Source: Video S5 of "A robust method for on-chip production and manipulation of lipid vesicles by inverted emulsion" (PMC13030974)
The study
The authors make lipid vesicles in one well of a two-well slide joined by a channel, add molecules through the other well, and image the vesicles directly in the device.

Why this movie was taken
It belongs to the test of chemically induced gene expression. Vesicles (99.5% DOPC, 0.5% of the membrane dye DiD) enclose an E. coli cell-free expression system and two plasmids: LuxR under a T7 promoter and EGFP under the pLux promoter. LuxR with the inducer AHL is meant to switch on EGFP. This is thought to be the control without AHL. Confocal microscopy, one greyscale panel; the channel shown is not labelled (DiD marks membrane, EGFP would report expression). The clock runs 00:00 to 05:54, apparently hours:minutes, 60 frames, so about 6 min apart (the methods say 5 min). Scale bar 50 µm.

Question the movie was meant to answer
Does the fluorescence or the state of the vesicles change over about 6 h, and if so how and where?

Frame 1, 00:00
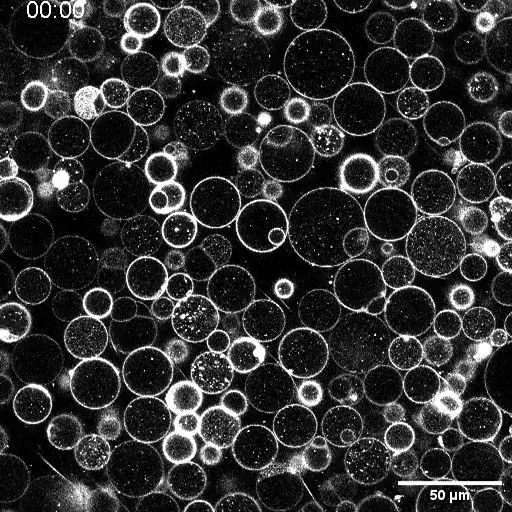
These synthetic cells are DOPC vesicles enclosing an E. coli cell-free expression system. Inside, T7 polymerase should transcribe the LuxR gene and the extract's ribosomes should translate it. LuxR normally needs AHL, a small inducer that crosses lipid bilayers, to become stable and active as a dimer; it then recruits E. coli RNA polymerase to pLux and turns on EGFP. Without AHL, the vesicles should make LuxR but little EGFP beyond promoter leak, so this probable control tests leak and whether the compartments survive for about six hours.

At the start the population is intact and crowded: most vesicles are round, roughly 10–35 µm across, and touch without visibly merging. Their sharp rims fit DiD in the membrane, and their lumens are mostly dark, with no even glow as soluble EGFP would give. If this channel records only DiD, though, dark lumens say nothing about expression.

The vesicles already differ from one another. Several enclose smaller vesicles, and many hold bright specks, probably lipid fragments or aggregates carried in during the inverted-emulsion transfer. Thick, bright rims may be multilamellar or lipid-rich membranes, although vesicles cut away from their equator can also look broader. Bright clumps between vesicles are probably leftover lipid.

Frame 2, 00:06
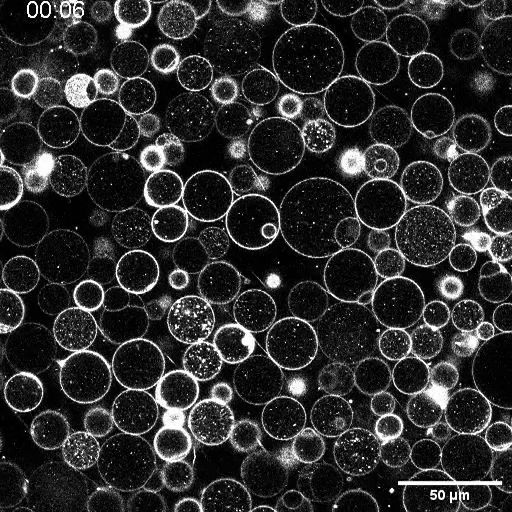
The synthetic cells stay intact over these six minutes, and the lumens still show no even glow. That is expected this early even with AHL present, because the extract must first make LuxR, then EGFP, and EGFP must mature; so this frame only sets a baseline. The vesicles shift together by about 6 µm while keeping most neighbours, which points to stage drift or bulk flow rather than individual motion.

Many small vesicles that were bright rings are now filled discs, while several larger ones show wider outlines. The optical section has probably moved towards the caps of small vesicles resting on the floor, so these are not lipid filling or growth. This favours the off-equator explanation for some of the thick rims noted earlier. Some enclosed vesicles also disappear, probably out of plane rather than by fusion. Specks change position inside several lumens, suggesting particles free to diffuse in a fluid interior.

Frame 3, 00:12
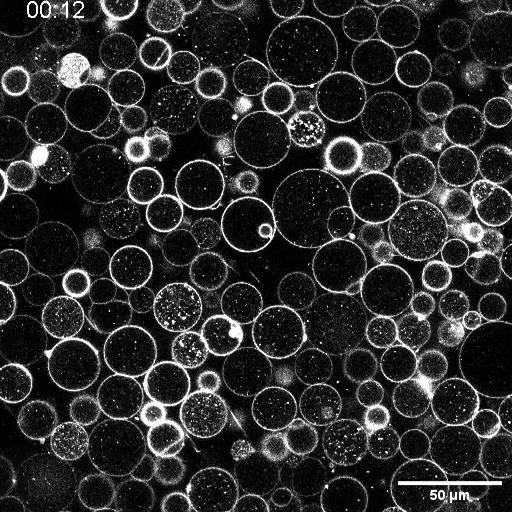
The synthetic cells remain intact, and their lumens still show no even glow, so there is no sign of EGFP build-up if this channel records it. As before, twelve minutes is too early to tell leak from no expression.

The vesicles again drift together by several micrometres, but some now also move relative to their neighbours. In one cluster, two vesicles that pressed against a larger one pull away, and all three stay round and closed. Those contacts were therefore reversible, with no sign of fusion, probably just crowding or weak adhesion.

Several small, bright vesicles open from discs into clear rings, while an adjacent vesicle changes from a ring into a filled disc and its enclosed vesicle vanishes from view. Such opposite changes fit vesicles centred at different heights, with focus shift or vertical movement exposing different cross-sections, rather than growth or content loss. They correct my simpler picture of small vesicles all resting on the floor.

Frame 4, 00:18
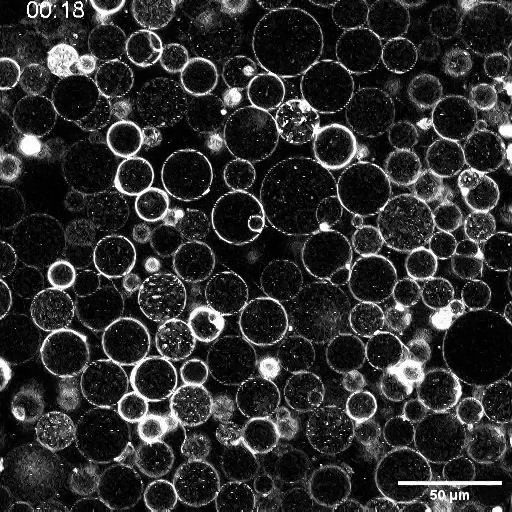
The synthetic cells remain closed and show no sign of switching on EGFP: most lumens are still dark between their specks. One large, faint vesicle gains a hazy central patch, but soluble EGFP would spread evenly through the lumen, so the haze is more likely an out-of-focus vesicle or membrane cap. At 18 minutes this still cannot separate the no-AHL condition from a normal expression lag.

The packed layer shifts together by about 8 µm, and the height of the optical section through it changes again. A blurred patch inside one vesicle sharpens into a small ring, showing it is an enclosed vesicle, which supports the view that enclosed vesicles vanish by leaving the plane. Another enclosed vesicle keeps the same place beside its host's membrane, so it may be docked there.

The bright lipid deposit wedged between several vesicles now shows a broader section with a darker core, perhaps a small lipid-coated vesicle. Its neighbours remain separate, so it may bridge them without fusing them.

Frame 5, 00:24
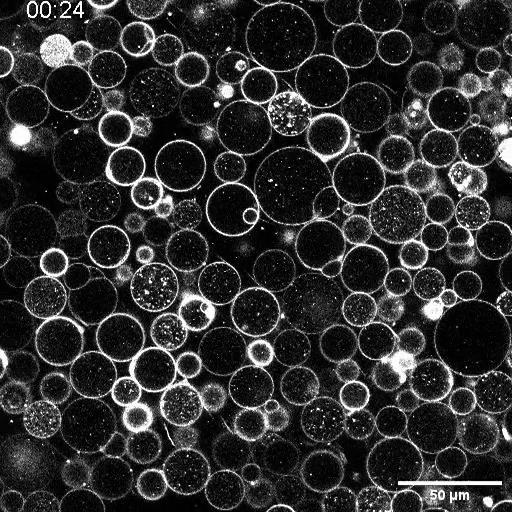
The synthetic cells still show no sign of EGFP build-up: most lumens stay dark between specks. One small vesicle looks like an evenly filled disc, but it has been filled and grainy since 00:00 and through several optical heights, so dye-rich or lipid-rich contents explain it better than a membrane cap or new expression. A dark lens inside it at 00:00 and 00:06 excluded this material and was probably an enclosed vesicle. At 24 minutes a normal lag still remains possible.

The packed layer drifts about 6 µm, keeping most neighbours. Specks that looked streaked now appear as round dots, so the streaks were probably motion during scanning; the fluid lumens carry discrete particles. An enclosed vesicle again keeps its place against its host's membrane, strengthening the case for docking, and another stays beside its host's bright, lipid-rich crescent. A small bright vesicle again opens from a disc into a ring, fitting a height change.

Low in the layer, one vesicle's edge is now an isolated arc. It may have ruptured, but movement during scanning could also leave an incomplete outline.

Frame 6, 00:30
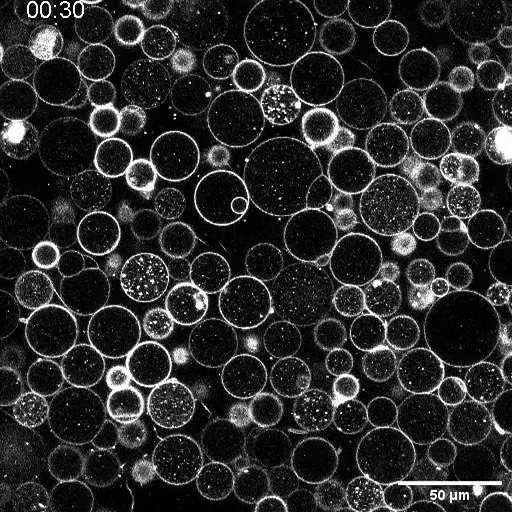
The synthetic cells remain intact with dark lumens between specks, so there is no sign of EGFP build-up. In the paper's companion two-colour movie, taken to show a vesicle induced with AHL, the lumen signal leaves its starting level only after about 1.5–2 hours, so half an hour fits either a lag or no induction.

The packed layer drifts about 6 µm, keeping most neighbours. The large faint vesicle loses its central haze and shows only scattered specks, which supports an out-of-focus membrane rather than dissolved reporter. One neighbour clears from a hazy disc to a speckled ring while another fills in, again fitting height changes.

Some contacts look firmer than mere crowding. One doublet keeps a nearly flat wall with bright lipid at its edge, and the enclosed vesicle again holds its place against its host's membrane. Both suggest adhesion without fusion.

The isolated arc is gone from its expected place, but thread-like strands lie between other vesicles. Loose lipid strands or tubes now seem likelier than the rupture I suggested.

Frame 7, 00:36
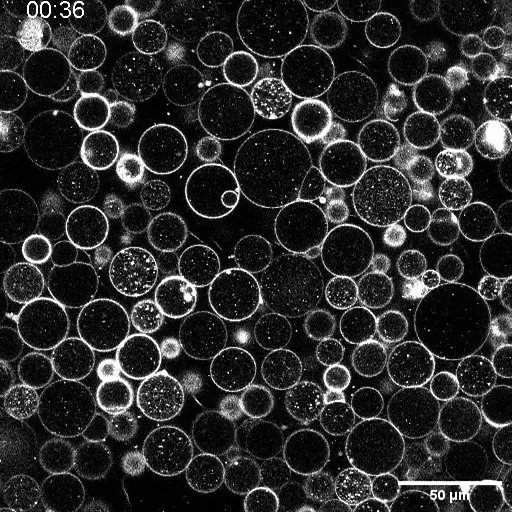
The synthetic cells stay closed, although one could be mistaken for bursting. A vesicle about 16 µm across, a clear ring touching its neighbours at 00:30, is now a hazy patch with bright lipid at one edge and a curled strand. A membrane that opened and failed to reseal could leave such a remnant. However, the same site showed similar haze and the same bright lipid at 00:24, just before the ring came into view. The optical section has therefore more likely passed back to this vesicle's cap and the lipid clump beside it. The curled strand is probably a loose lipid tube, or part of the membrane cut at a slant. Its neighbours stay round and closed, and nothing reports release of the extract.

Elsewhere the layer drifts about 6 µm. The flat-walled doublet and the docked enclosed vesicle persist, so these contacts outlast the drift. Surviving lumens show no even glow suggesting EGFP build-up, as expected this early whatever the condition.

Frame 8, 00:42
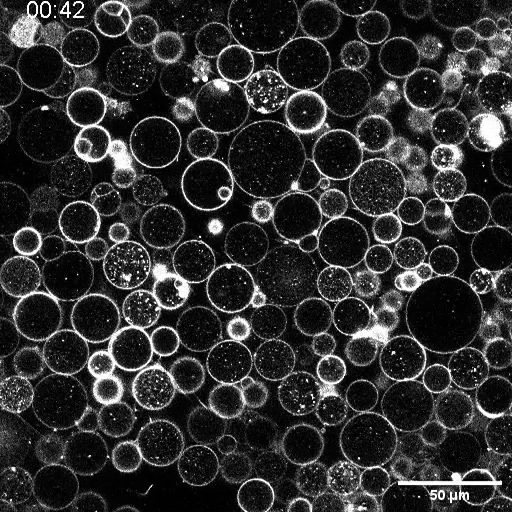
The synthetic cells show no clear loss at 00:42. A clear vesicle about 15 µm across, pressed against a round neighbour at 00:36, now shows only a smaller, hazy section with bright lipid and a spiky strand beside it, while the neighbour stays round and closed. A local rupture could look like this, but the section has clearly moved: many small vesicles open from discs into rings in the same step, while a few do the reverse. A cut nearer this vesicle's cap, bringing lipid from the junction into view, is the simpler reading. The vesicle that turned hazy at 00:36 also remains a hazy section beside its lipid clump.

A bright clump elsewhere resolves into tiny, thick-rimmed vesicles, so at least some of what I called leftover lipid is vesicular. The docked enclosed vesicle and flat-walled doublet persist, supporting stable adhesion. The layer's drift slows slightly, to about 5 µm in this step.

Lumens remain without even glow; at 42 minutes, that still cannot exclude an expression lag.

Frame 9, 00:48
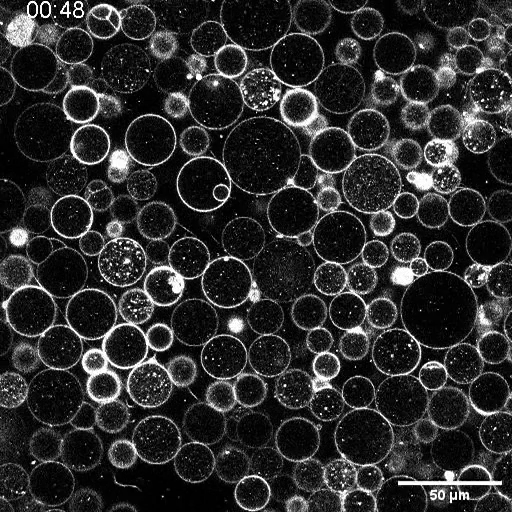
The synthetic cells show no loss, and both vesicles that had faded into haze are accounted for. Where a smaller hazy section lay at 00:42, a closed, clear vesicle about 14 µm across sits against the same round neighbour; the strand is gone and the bright lipid beside them is much reduced. The vesicle that became a hazy patch at 00:36 is again a closed section, about 13 µm across, beside its lipid clump. Burst vesicles could not re-form this way, so both were probably cut near their caps.

Several small vesicles close from rings into bright discs while hazy ones open into rings, again fitting different heights. The dense mass that seemed to lie inside one vesicle is no longer in its section, yet its membrane stays round and closed, so the mass probably lay above or below the plane, or shifted within the lumen. The docked enclosed vesicle keeps its place with a wider section, which supports lasting contact.

Near the bottom, a loose thread now forms a long wavy curve, as expected of a flexible lipid tube.

Lumens remain dark between specks, with no sign of EGFP build-up.

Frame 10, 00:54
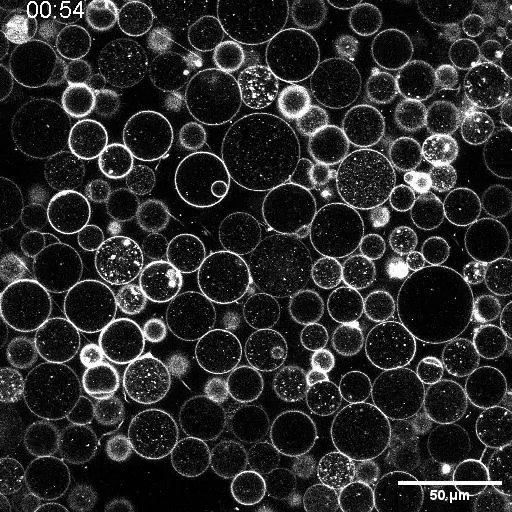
The synthetic cells stay closed, with no clear rupture and no even lumen glow. At 54 minutes this says little about induction, because in the companion AHL movie the lumen signal is still at its starting level by this time.

Many small vesicles close from rings into hazy discs while several large ones widen slightly, as expected if the optical section climbed past the small vesicles' equators. One bright, hazy clump wedged between two vesicles gives way to a closed ring about 16 µm across in the same gap. A ring of this size held the gap up to 00:30, so the clump was almost certainly the same vesicle's cap with some lipid above it, rather than debris that was replaced. A small enclosed vesicle also comes into view inside a previously clear host, while the docked one keeps its place.

A thin thread still leaves the rim of one vesicle and shifts with it, so some strands are probably membrane tethers rather than loose debris. In the most speckled lumen, some specks look clumped, possibly early aggregation or simply a new plane.

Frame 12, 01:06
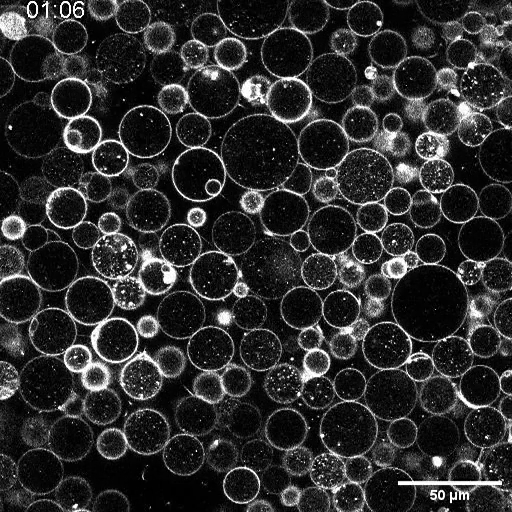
The synthetic cells still show no even lumen glow at 66 minutes. This is still within the lag: in the companion AHL movie reporter is not yet visible by this time, so neither low leak nor slow expression is favoured. The large faint vesicle regains its hazy central patch, which vanished once before; recurring, off-centre haze fits an out-of-focus membrane, not accumulating soluble reporter.

One densely speckled vesicle is changing its section abruptly. It measured about 19 µm across up to 01:00, when a bright patch lay against its wall; by 01:06 it is a rounded, crowded disc about 14 µm across with that patch still at its edge. Its edge is not torn, so it has probably moved up or down relative to its neighbours, although compaction of its contents could contribute. Its thick-rimmed neighbour opens into a wide, clear ring while staying closed.

Elsewhere, many small vesicles open from discs into rings, reversing the previous interval. A bright clump beside the largest clear vesicle resolves into a thick-rimmed vesicle, and one enclosed vesicle disappears from its host while another appears elsewhere. The docked one stays against its membrane.

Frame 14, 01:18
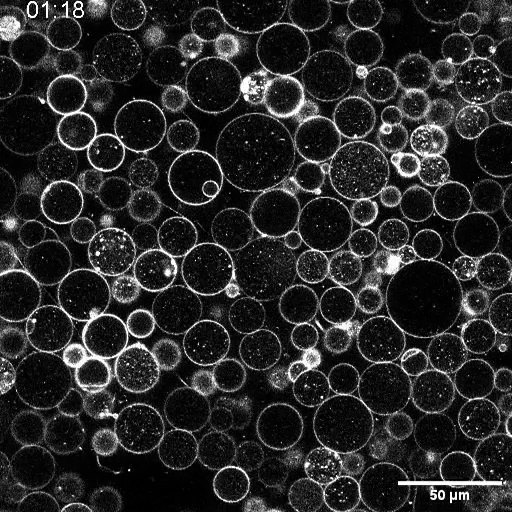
The synthetic cells still show no even EGFP-like glow at 78 minutes. In the companion AHL movie reporter has barely begun to rise by now, so this remains uninformative about leak. The large faint vesicle loses its central haze again, weakening any case for reporter build-up.

The densely speckled vesicle that shrank at 01:06 keeps a rounded, speckled section about 14 µm across at 01:12 and 01:18, with bright lipid still against one wall. It has not collapsed, but it has not regained its earlier width either, so it has probably shifted in height between its neighbours. Another speckled vesicle, about 19 µm across, is reduced to a smaller hazy disc by 01:12. Because the disc is round and shows no torn membrane, a height change is likelier than rupture.

One thick-rimmed vesicle again shows a flat membrane pair across its base, as it did at 00:30 and 00:54, and it is still there at 01:18. It is probably an internal partition or a vesicle pressed against its wall. Another host's bright internal mass shrinks in two steps while its outer membrane stays closed, fitting contents leaving the plane rather than escaping.

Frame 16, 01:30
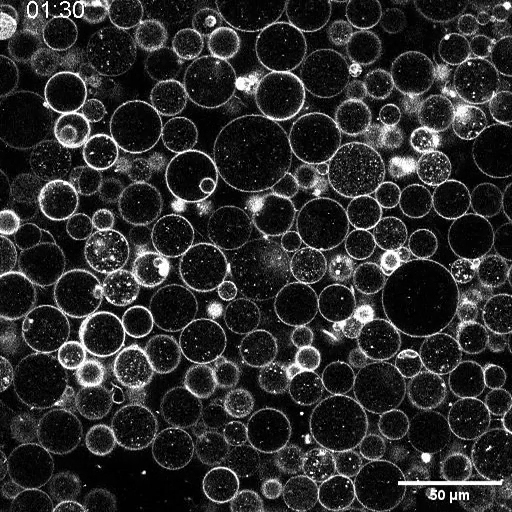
The synthetic cells show no even EGFP-like glow at 90 minutes and no clear rupture. In the companion AHL movie reporter is only starting to leave its baseline at about this time, so a dark lumen does not yet favour low leak over slow or inactive extract. The large faint vesicle's off-centre haze returns for a third time, as expected of an out-of-focus membrane.

The densely speckled vesicle narrows further, to about 11 µm by 01:30, and its bright lipid now fills much of the section. Its thick-rimmed neighbour again opens into a clear ring, about 19 to 24 µm across, as the section shifts. Other vesicles regain their width when the optical height returns, but this one does not, so it is probably leaving the plane, perhaps pushed by its larger neighbours; slow collapse is not excluded.

Internal compartments are retained. One host's bright mass returns, now resolved as lipid beside a small vesicle against the wall, supporting movement out of plane rather than escape. The flat membrane pair vanishes by 01:24 as its host narrows into a thick, hazy ring, so it probably left the section. The docked vesicle stays put.

Near the lower left, a loose lipid strand appears as a hooked loop, fitting a flexible tube.

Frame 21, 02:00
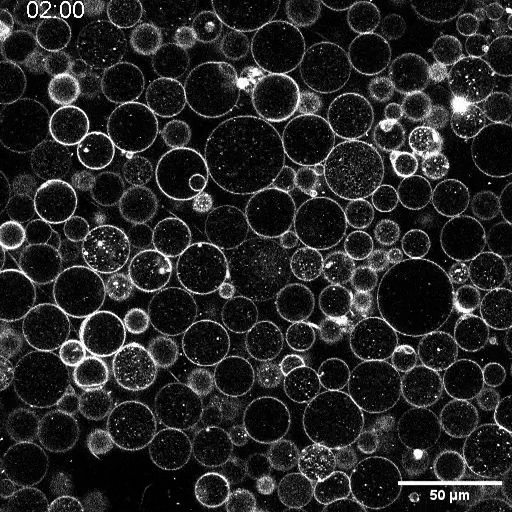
The synthetic cells still show no even EGFP-like glow at two hours. In the companion AHL movie the lumen is only just visibly filling by this time, so a silent pLux and a slow or inactive extract still look alike.

Near the bottom, one vesicle is being bent. It was round, about 18 µm across, at 01:18 and 01:30; it flattens from 01:36 and by 02:00 measures about 19 by 13–14 µm, with a dent that follows the curve of its heavily speckled neighbour and another on the opposite side, where a further vesicle is coming into view. Round vesicles under tension resist such bending, so it probably has spare membrane and is squeezed by the packed layer. It starts as one round compartment, which argues against two fused vesicles.

The densely speckled vesicle between two large clear ones shrinks to bright lumps, with some speckled section left at 02:00; leaving the plane and collapse both fit. The flat membrane pair returns, confirming that it had left the section, and the docked enclosed vesicle stays against its host's wall. In the heavily speckled lumen, coarser bright specks persist through focus changes from 01:36, giving modest support to aggregation.

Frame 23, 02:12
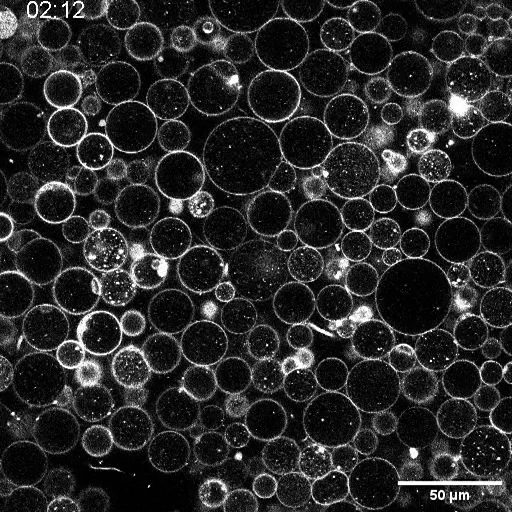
The synthetic cells still show no even EGFP-like glow at 02:12, about when the companion AHL-induced vesicle becomes visibly filled. No vesicle clearly bursts.

The vesicle near the bottom keeps its waist at 02:06 and 02:12, with one dent against its speckled neighbour and the other facing the vesicle below. A lasting squeeze of a slack membrane explains this better than division.

The docked enclosed vesicle shrinks in section and leaves only faint haze inside its closed host. The haze lies further round the wall than the ring did at 02:06, so the vesicle is probably sliding along the membrane while passing out of the plane. Another host gains an inner membrane arc that becomes a lens-shaped compartment against its wall, probably a flattened enclosed vesicle coming into view. The densely speckled vesicle is reduced to small bright lipid pieces at its old contact.

The heavily speckled lumen loses its coarsest bright specks at 02:06 and regains them at 02:12, so the apparent number of clumps depends on height, although the clumps may be real.

Near the lower left, a loose strand stretches into a long wavy line, as a flexible lipid tube would.

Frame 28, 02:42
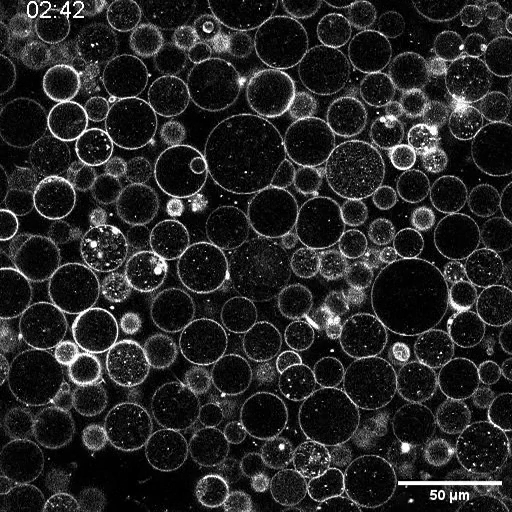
The synthetic cells show no even EGFP-like glow at 02:42, when the companion AHL-induced vesicle is already plainly filling. If this channel records EGFP, pLux is silent or weakly leaky, or the extract is inactive.

The optical section rises and falls with a steady period of about 22 minutes. The large faint vesicle's haze follows it, fading at 02:18, returning by 02:30 and weakening again at 02:42. This regularity points to focus cycling of the microscope, and strongly favours out-of-focus membrane or lipid over reporter.

The docked enclosed vesicle returns at 02:18 at a new place: it has moved about 30° round its host's wall since 02:06 and 50–60° by 02:36, without losing contact. Adhesion in a fluid membrane would allow this, but so would rotation of the host.

The densely speckled vesicle is gone from the section by 02:18, and its two large neighbours close the gap. A new hazy disc, about 10 µm across, appears in another gap by 02:36 and widens to 11 µm, probably a vesicle moving into the plane. The waisted vesicle near the bottom keeps its shape between its neighbours, fitting a slack membrane rather than division.

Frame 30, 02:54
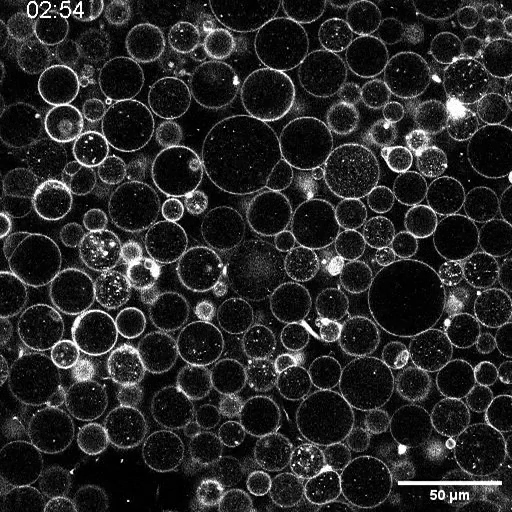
The synthetic cells show no even EGFP-like glow at 02:54 and no clear rupture, so any recorded EGFP remains below obvious detection. The layer barely changes by 02:48; most differences then appear together by 02:54. Small discs open into rings while a thick-rimmed vesicle becomes a hazy disc, which fits a new optical height rather than many vesicles changing at once. The large faint vesicle's central haze returns with that shift, again fitting out-of-focus membrane.

The vesicle that appeared in a gap as a hazy disc opens to a ring, about 14 µm across at 02:48 and 16 µm at 02:54. Part of this follows the height shift, but the gap was empty at earlier heights of the same cycle, so the vesicle is probably moving into the plane.

The new section shows more nested compartments. A bright, compact lipid body now lies against the inside wall of a thin-rimmed vesicle about 13 µm across, so it is probably enclosed. Another clear host gains a hazy internal disc, while the docked vesicle narrows in place.

The waisted vesicle looks rounder, with bright lipid at its dent; it also looked rounder at this height at 01:48, so this need not be relaxation.

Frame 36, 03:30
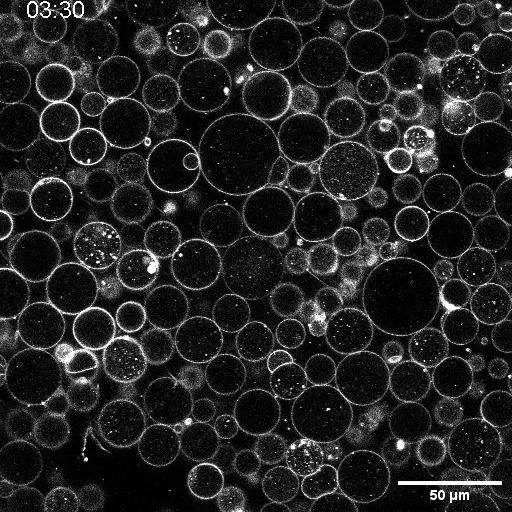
The synthetic cells still show no even EGFP-like glow at 03:30, when the companion AHL-induced vesicle is past half of its final signal. If this channel records EGFP, pLux is silent or only weakly leaky; inactive extract would look the same. No vesicle clearly bursts.

The optical section shifts to a new height by 03:06, nearly restores the earlier view at 03:18, then shifts again. The flat-walled, domed vesicle, a speckled vesicle that shrinks to a hazy disc and the large faint vesicle's haze all follow this reversal, so none shows growth, collapse or expression. By contrast, the vesicle that entered a gap after 02:30 narrows only briefly at 03:06, then stays a clear ring about 16–17 µm across at both heights, so it has settled into the plane.

The waisted vesicle near the bottom is again deeply dented between its two neighbours, fitting spare membrane under squeeze. The docked enclosed vesicle opens to a clear ring about 8 µm across, still against its host's wall. The thick strand in the lipid cluster does not return at 03:18, so it probably moved or folded. In the heavily speckled lumen, specks keep rearranging, consistent with mobile aggregates in fluid.

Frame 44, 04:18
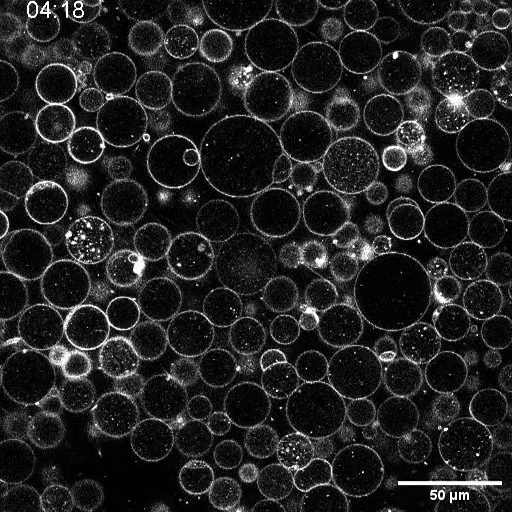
The synthetic cells show no even EGFP-like glow at 04:18, when the companion AHL-induced vesicle is nearly at full brightness. If this channel records EGFP, pLux is silent or weakly leaky; inactive extract would look the same. The large faint vesicle's haze still follows optical height.

A nested pair becomes visible. The vesicle that settled into a gap by 03:18 looked like one bright ring; from 03:36 a second membrane separates from it, leaving a thin, speckled crescent beside its clear lumen. The crescent lies on one side at 03:36, the other at 03:48 and the top by 04:00. Most likely a large inner vesicle rolls within a host only slightly wider, keeping contact along the shared wall.

Other enclosed vesicles differ in mobility. The docked one stays against its host's wall, whereas a small one in a speckled host lies near the base at 03:36 and 04:00, then near the opposite wall at 04:18, so it is probably free to diffuse.

A blurred, round, speckled vesicle is back between the two large clear ones by 04:12, probably the one that left the section by 02:18, which argues against its collapse. The waisted vesicle stays dented between its neighbours, and bright lipid at a junction persists through several heights.

